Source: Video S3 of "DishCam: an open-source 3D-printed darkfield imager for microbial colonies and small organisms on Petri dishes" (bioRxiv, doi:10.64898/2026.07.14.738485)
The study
The authors build a low-cost darkfield imager, with a Raspberry Pi camera above a Petri dish and an LED strip below it, and test it on several organisms growing or moving on agar or agarose plates.

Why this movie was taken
It tests the device in a multi-day timelapse, repeating a published social motility assay, which follows the behaviour of a trypanosome colony on a surface. Procyclic (insect-stage) Trypanosoma brucei were inoculated at the centre of a 90 mm dish of SDM79 medium with agarose and kept at room temperature. The strain is not stated. There is one panel, showing the dish from above. There is no fluorescent marker: material on or in the gel that scatters light looks bright on a darker background. The paper does not explain the blue tint. Images were taken every 2 min over 7 days; the file has only 225 frames, so the real time per movie frame is uncertain. No clock or scale bar is visible in the frames supplied; the dish gives the scale.

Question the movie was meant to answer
How do the size, shape and position of the colony change over the days after inoculation, if at all?

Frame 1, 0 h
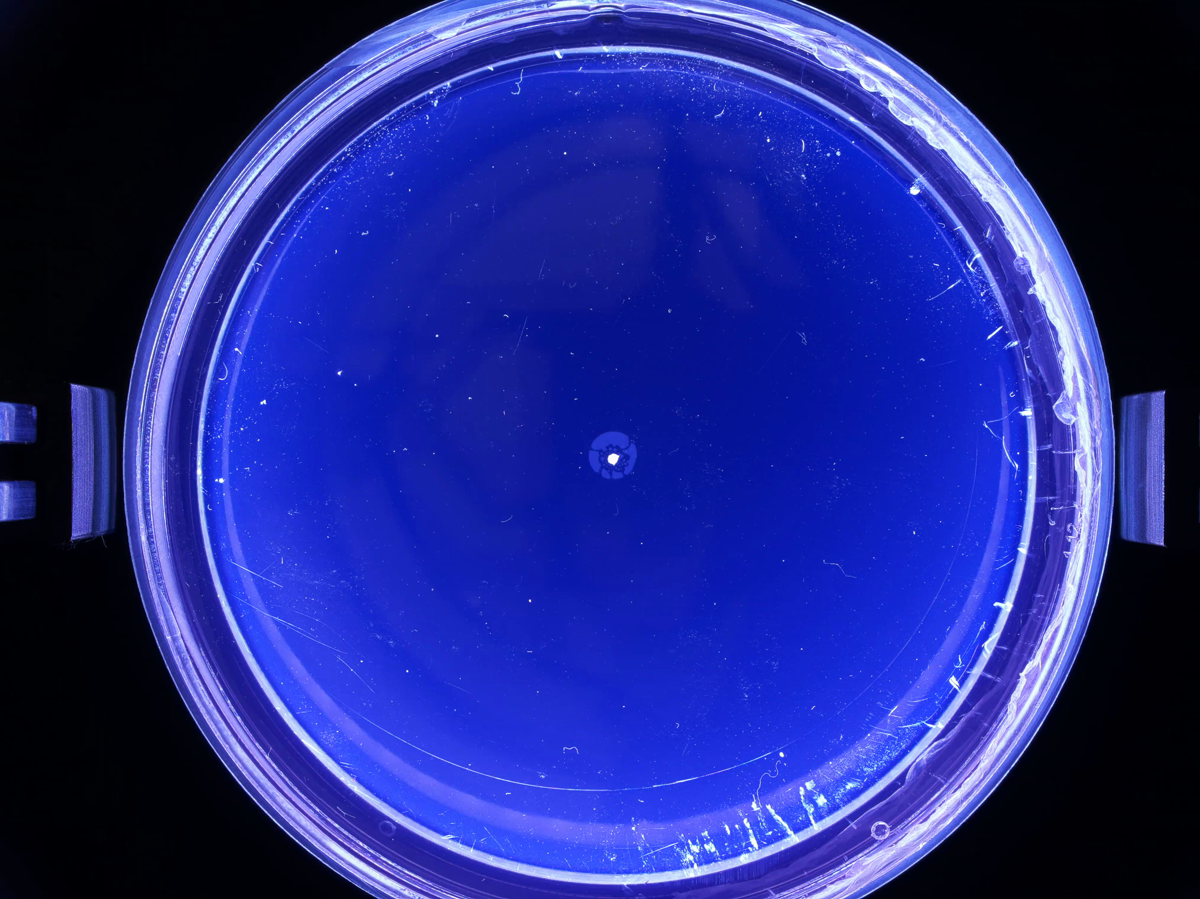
Procyclic *Trypanosoma brucei*, the form that lives in the tsetse fly, swims with a single flagellum attached along the cell body, its beat driven by axonemal dynein. SDM79 supplies nutrients, including the amino acid proline, a major fuel at this stage, while the agarose holds the cells in a thin film of surface fluid. In other social motility assays, cells divide, gather at the colony edge and advance together as radial projections. Those groups acidify their surroundings, and the pH gradients, sensed through cAMP signalling at the flagellum, help drive them outward and make neighbouring projections avoid one another. This assay asks whether this population spreads as a disc, sends out arms or shifts position.

At the start, the probable inoculum is a single compact, roughly round patch about 4–5 mm across at the dish centre, scattering only weakly, as a thin layer of cells and fluid would. No projections leave it, and the surrounding gel shows no recognisable colony growth. The dark, notched markings inside the patch may reflect uneven drying or cell deposition, but the very bright central spot could be a reflection, so neither can be read as cell density. Individual trypanosomes, about 20 µm long, are not resolved, so their swimming and division cannot be judged here.

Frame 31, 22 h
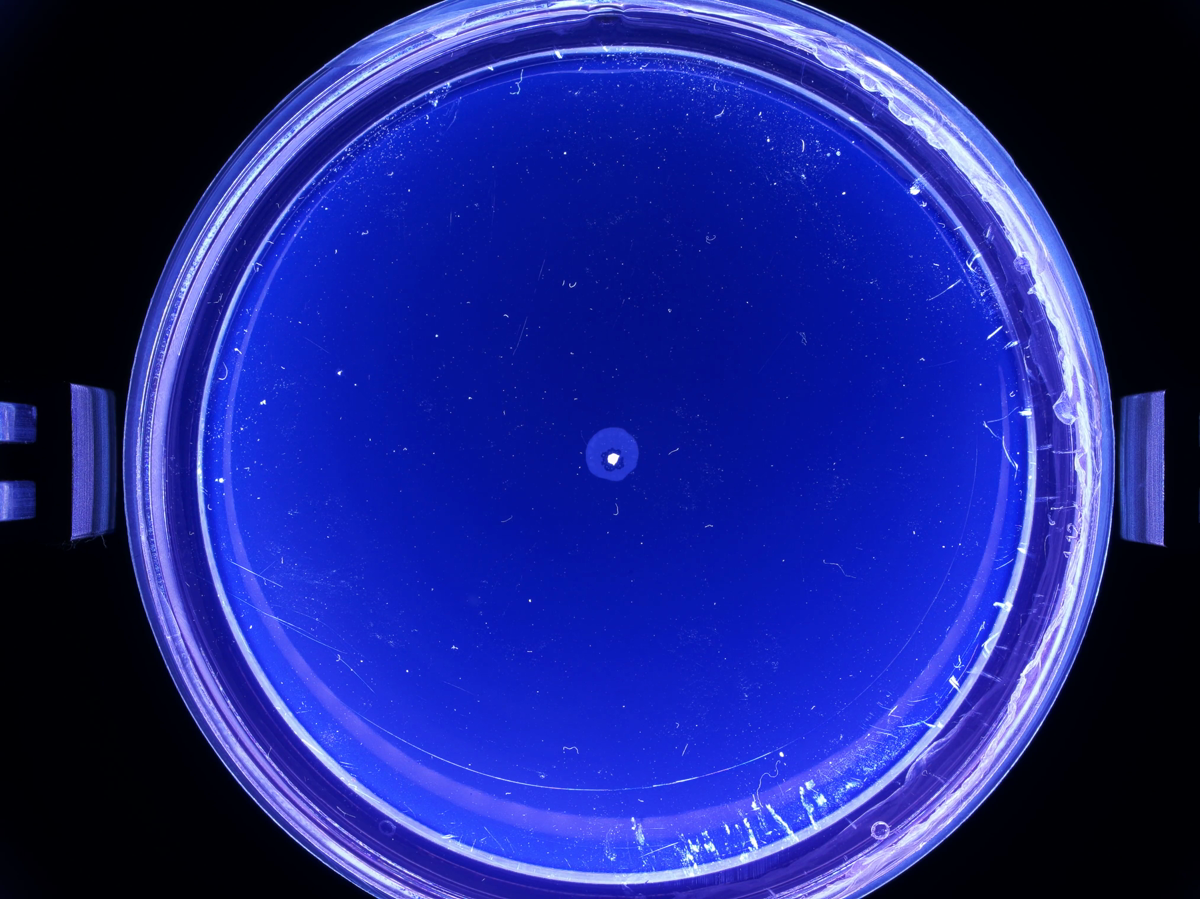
The trypanosomes are probably evening out into a continuous film before they begin spreading outward. Most of the notches crossing the patch fill in over the first 8 h or so, while its outline hardly grows; a small gap at the margin lingers to about 15 h before closing. Procyclic cells typically need around half a day to divide even at their warmer culture temperature, so this early filling more likely reflects swimming cells and surface fluid redistributing than new growth.

From about 11 h the margin edges outward, taking the patch from roughly 4.4 to 4.9 mm across by 22 h. That advance of about 0.25 mm, a dozen cell lengths, could come from division, motility or slow wetting of the gel. The patch stays centred and nearly round, without projections, although its lower margin is beginning to flatten. In other social motility assays, arms appear only after the population has built up, so this fits a pre-projection phase. The central bright spot does not change and still tells us nothing about cell density.

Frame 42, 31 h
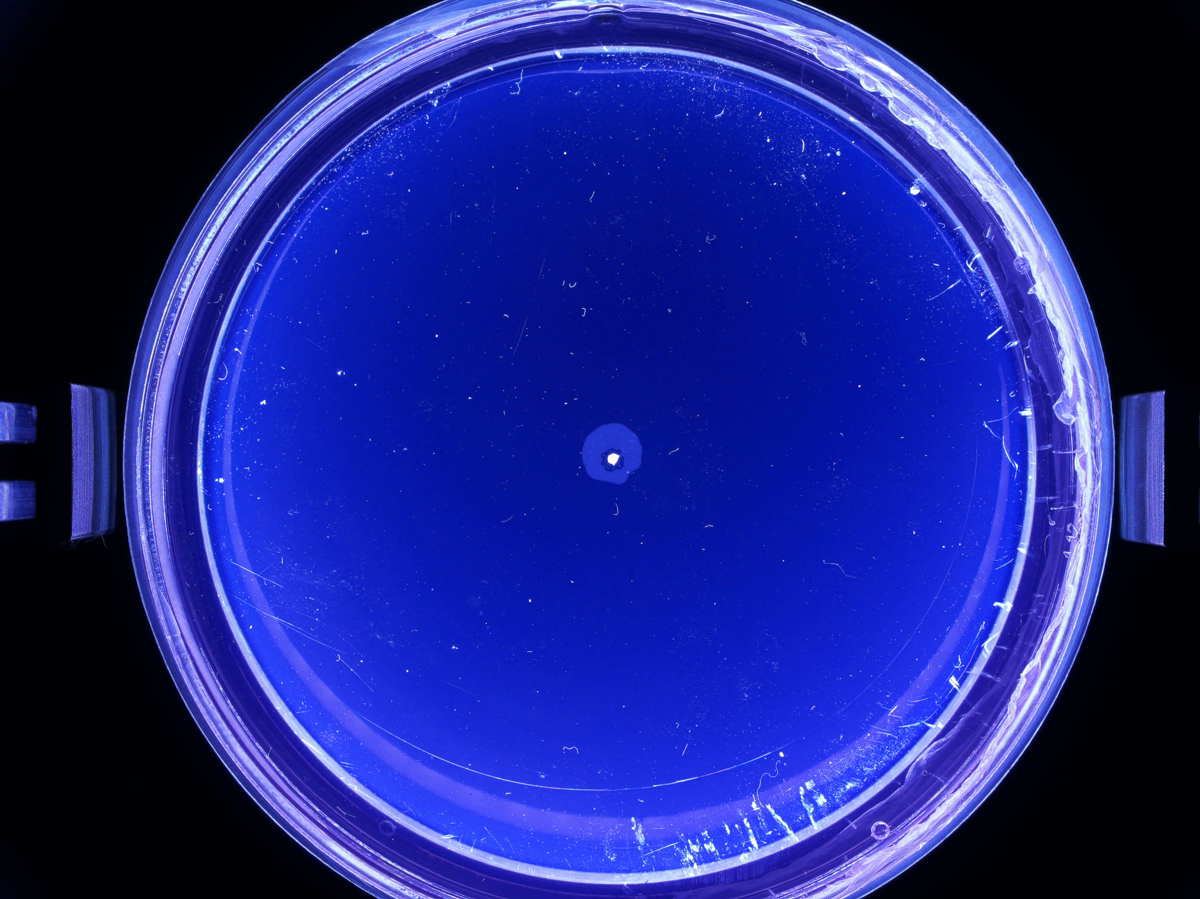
The trypanosome colony is now spreading faster as a nearly round sheet, with its diameter rising from about 4.9 to 5.5 mm between 22 and 31 h. The margin gains about 0.3 mm, or roughly 35 µm per hour, up from about 20 µm per hour before. In other work, a procyclic cell swims at up to tens of micrometres per second and could cover this distance in minutes, and the speed of migrating groups did not depend directly on that of single cells (PMC7987620), so swimming speed is unlikely to set the front's pace. More probably, surface tension confines the cells to their fluid film, and the edge advances only as their numbers, flagellar pushing and wetting of the gel allow.

The covered area grows by about a quarter without obvious loss of scattering, which fits continued division, though scattering cannot count cells. From about 27 h the lower margin becomes uneven, with a shallow lobe beside a small indentation that began as a flattened stretch. This could be an early local difference in cell advance, or uneven wetting; it is not yet a projection, and the colony remains centred.

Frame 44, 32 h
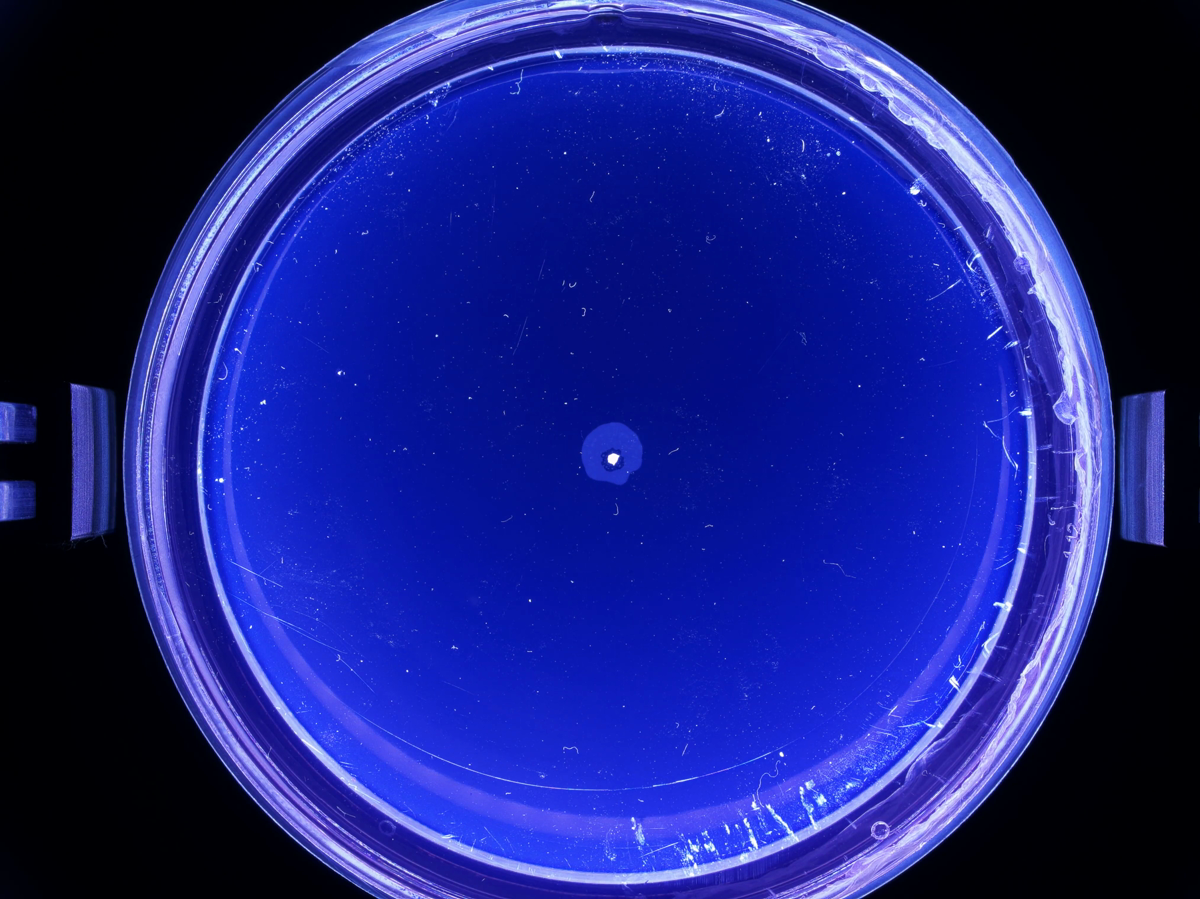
The trypanosome sheet keeps creeping outward. Its margin gains a few tens of micrometres, two or three cell lengths, in roughly an hour, which is near the limit of what can be measured here but fits the earlier pace. The colony stays centred, and its scattering looks even outside the central spot.

The shallow lobe on the lower margin persists and its neighbouring indentation looks slightly sharper, so the unevenness noted since 27 h is a lasting feature of the front. A small bright speck overlies the indentation, but it arrived suddenly at about 26 h, along with other new specks around the colony, when the margin there was already flattened. It is therefore more likely settled dust than the cause of the indentation. A flaw in the gel too faint to see could still be pinning the fluid edge there. Alternatively, cells may be gathering in the lobe and pushing harder, as in the early stages of projections in other social motility assays. Sustained outward growth of the lobe would favour the second reading; so far it has not become an arm.

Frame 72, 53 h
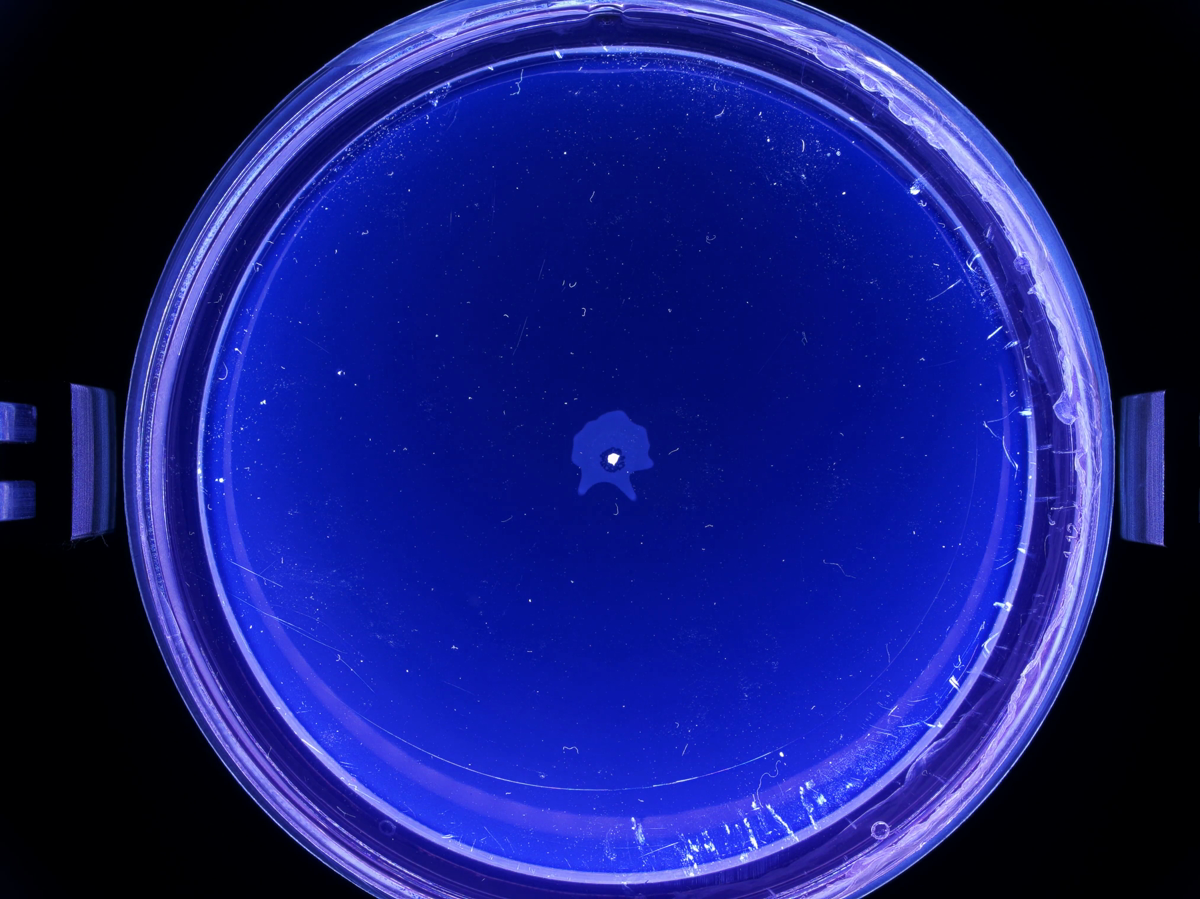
The trypanosome colony has switched from spreading as a disc to sending out projections. The lobe flagged at 32 h keeps lengthening and is a short arm by about 43 h. A second arm forms beside it over the next few hours, and by 53 h both are tapered and diverging. Their tips advance about 1.8 mm, while the margin between them hardly moves. Elsewhere the front gains roughly 1 mm and becomes scalloped, with a blunt point on the right flank.

Sustained outgrowth favours collective advance over simple wetting. The indentation on the far side of the first arm, next to the right flank, also stays put, so two lagging stretches of margin now frame that arm. Probably, dividing cells feed motile groups at the tips, while acid from their glucose metabolism collects in the gaps beside the arms and discourages entry there, as in other social motility assays (PMC8807625); uneven wetting could also stall those stretches. Neither pH nor cell movement is visible here. The main body remains around the inoculation site.

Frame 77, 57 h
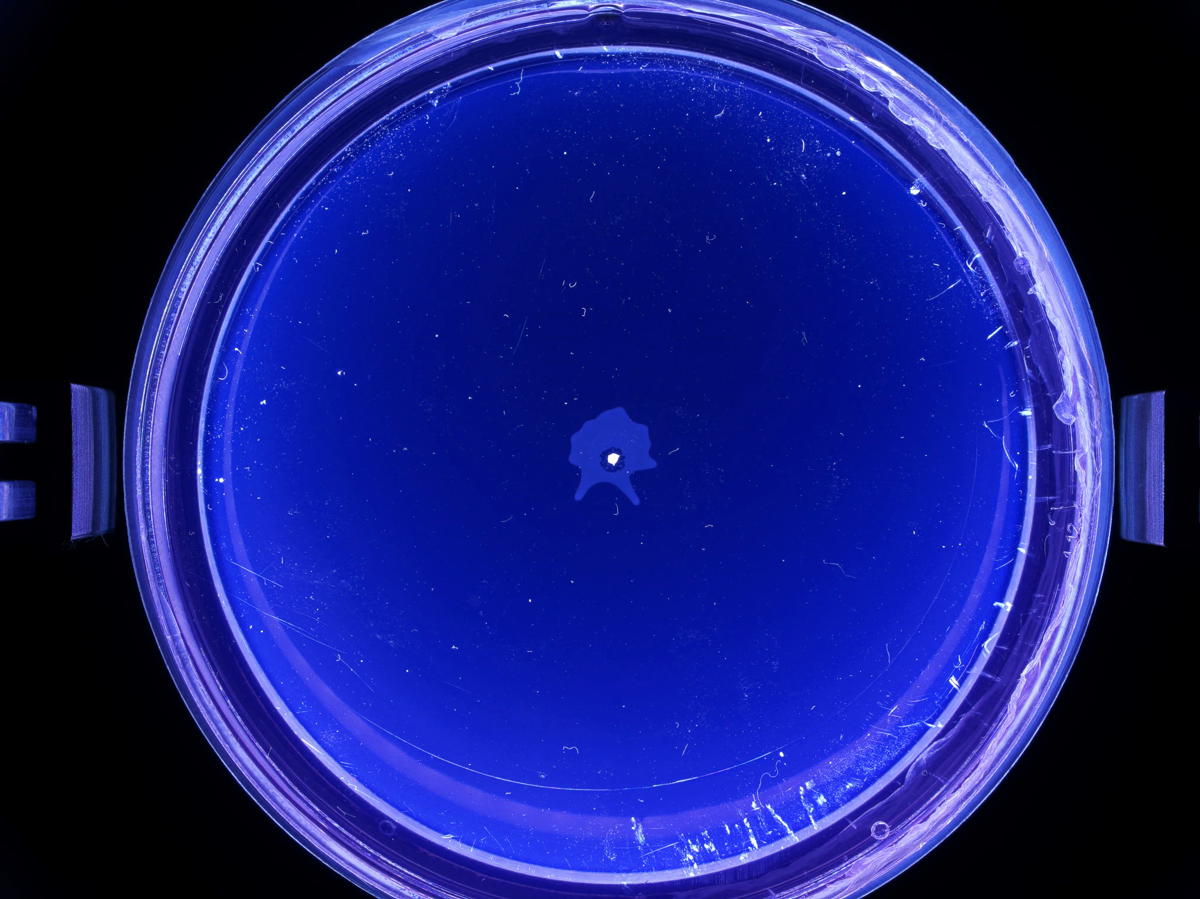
The trypanosome colony now advances fastest at its projections. Over about 4 h the two arm tips move outward by roughly 0.5 to 0.6 mm, about 150 µm per hour, while most of the rounded front gains only 0.2 to 0.3 mm. The margin between the arms stays almost still, so the arms lengthen and diverge by advance at their tips rather than being carried outward by the whole sheet.

The scallops elsewhere are also sharpening: the right-flank point extends by about 0.3 mm, the upper margin grows more angular, and seven points can now be told apart around the front. Points arising all round the margin suggest that no single local flaw can explain the pattern. Probably, small leads reinforce themselves, as tip cells reach fresher, less acidic medium and those behind, still dividing, keep supplying the arm. In other assays, self-made pH gradients guide such outward movement and keep arms apart; the divergence here fits that, but fluid spreading into narrow fingers could look similar. The main body remains over the inoculation site.

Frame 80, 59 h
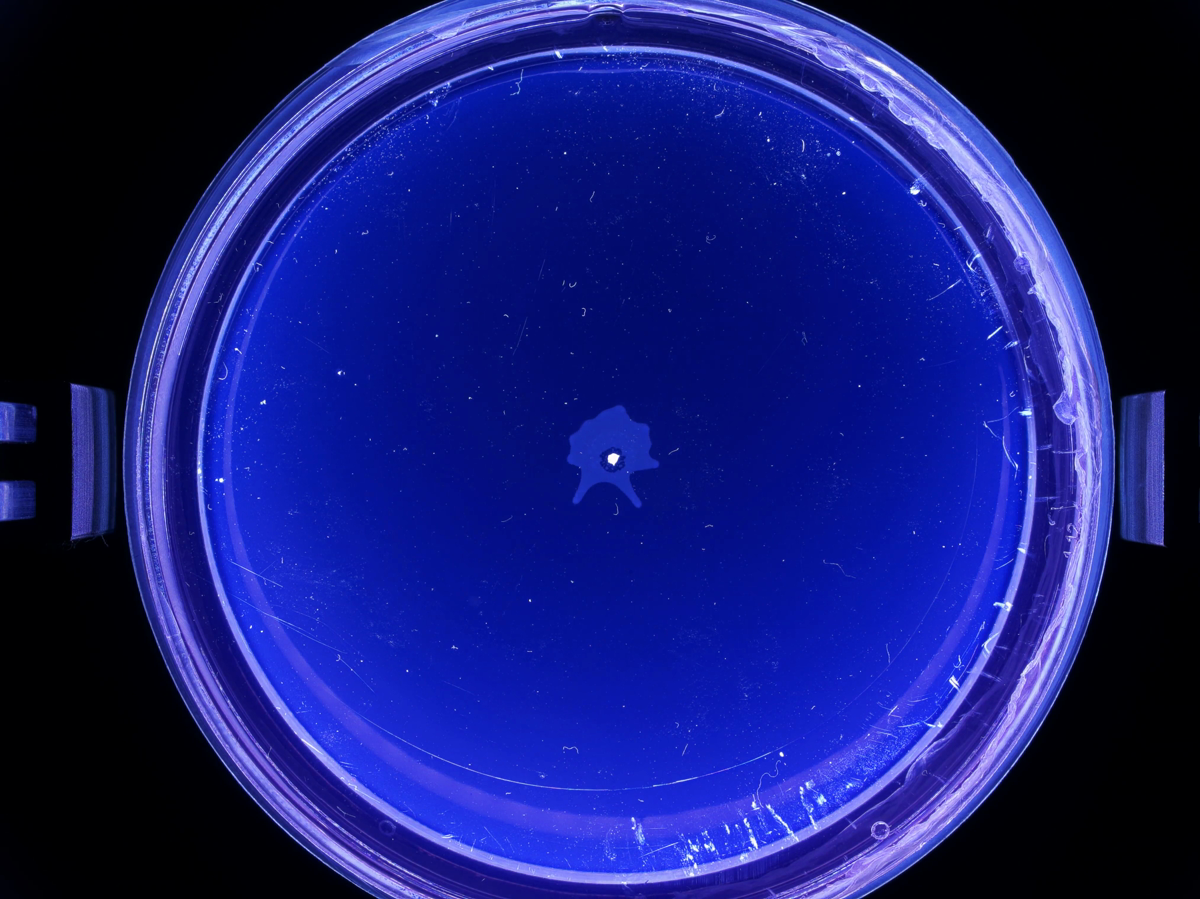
The trypanosome colony continues its tip-led spread without a change of mode. Over about 2 h, the two arm tips advance by roughly 0.2–0.4 mm, comparable to their earlier pace, while the right-flank point and upper corner gain perhaps 0.2 mm, close to the measurement limit. The margin between the arms remains still, and no new arm appears.

The arms lengthen without obviously thinning, fading or separating from the main body, so cells and fluid probably keep entering from behind as the tips move. Division within the arms could contribute too, but 2 h is short compared with a procyclic cell cycle. In other work, the flagellar phosphodiesterase PDEB1 limits cAMP and is needed for normal responses to pH gradients. Such sensing could keep these arms directed outward, but their steady divergence alone cannot distinguish it from fluid fingering along easily wetted gel.

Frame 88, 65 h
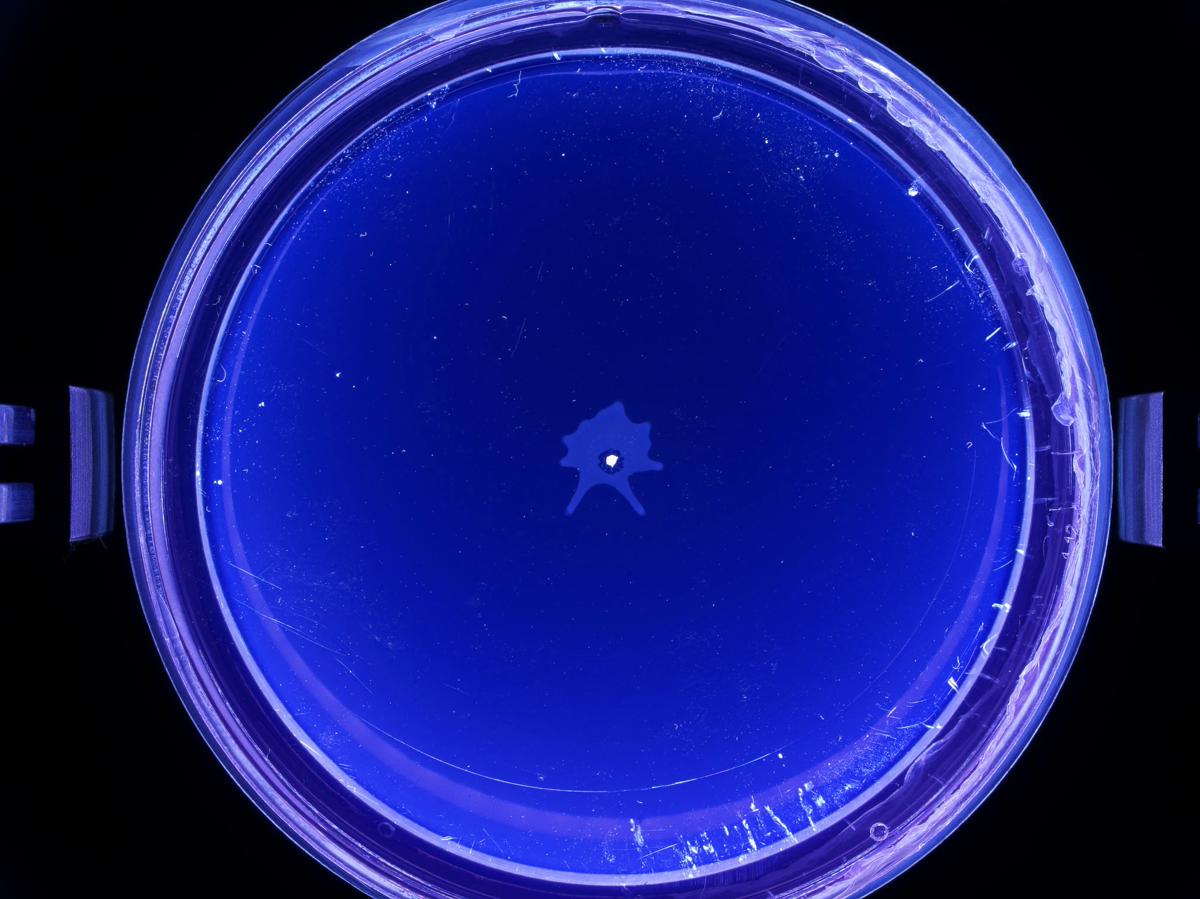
The trypanosome colony is turning from a disc with two arms into a star, as more of its front switches to point-led advance. Over about 6 h the two leading arm tips move out by roughly 1.0 and 0.7 mm, about 0.17 and 0.12 mm per hour, close to their earlier pace, and the gap between them widens from about 6.0 to 6.9 mm. The five shorter points, on the right flank, above and to the upper right, and two on the left flank, each gain about 0.5 mm, while the stretches between them lag and become concave.

Seven points spaced around the whole front favour a colony-wide process over a local gel flaw. The bright speck at the notch beside the first arm also disappears at about 61 h, together with fibres and other dust, as the plate is shifted slightly. It was therefore removable dust rather than an obstacle in the gel, and the notch keeps its place without it. Probably each group of cells acidifies the gel beside it, holding back the neighbouring edge while its own tip enters fresher medium; fluid fingering could also space points this way. The older arms may lead simply because they started first. The main body remains over the inoculation site.

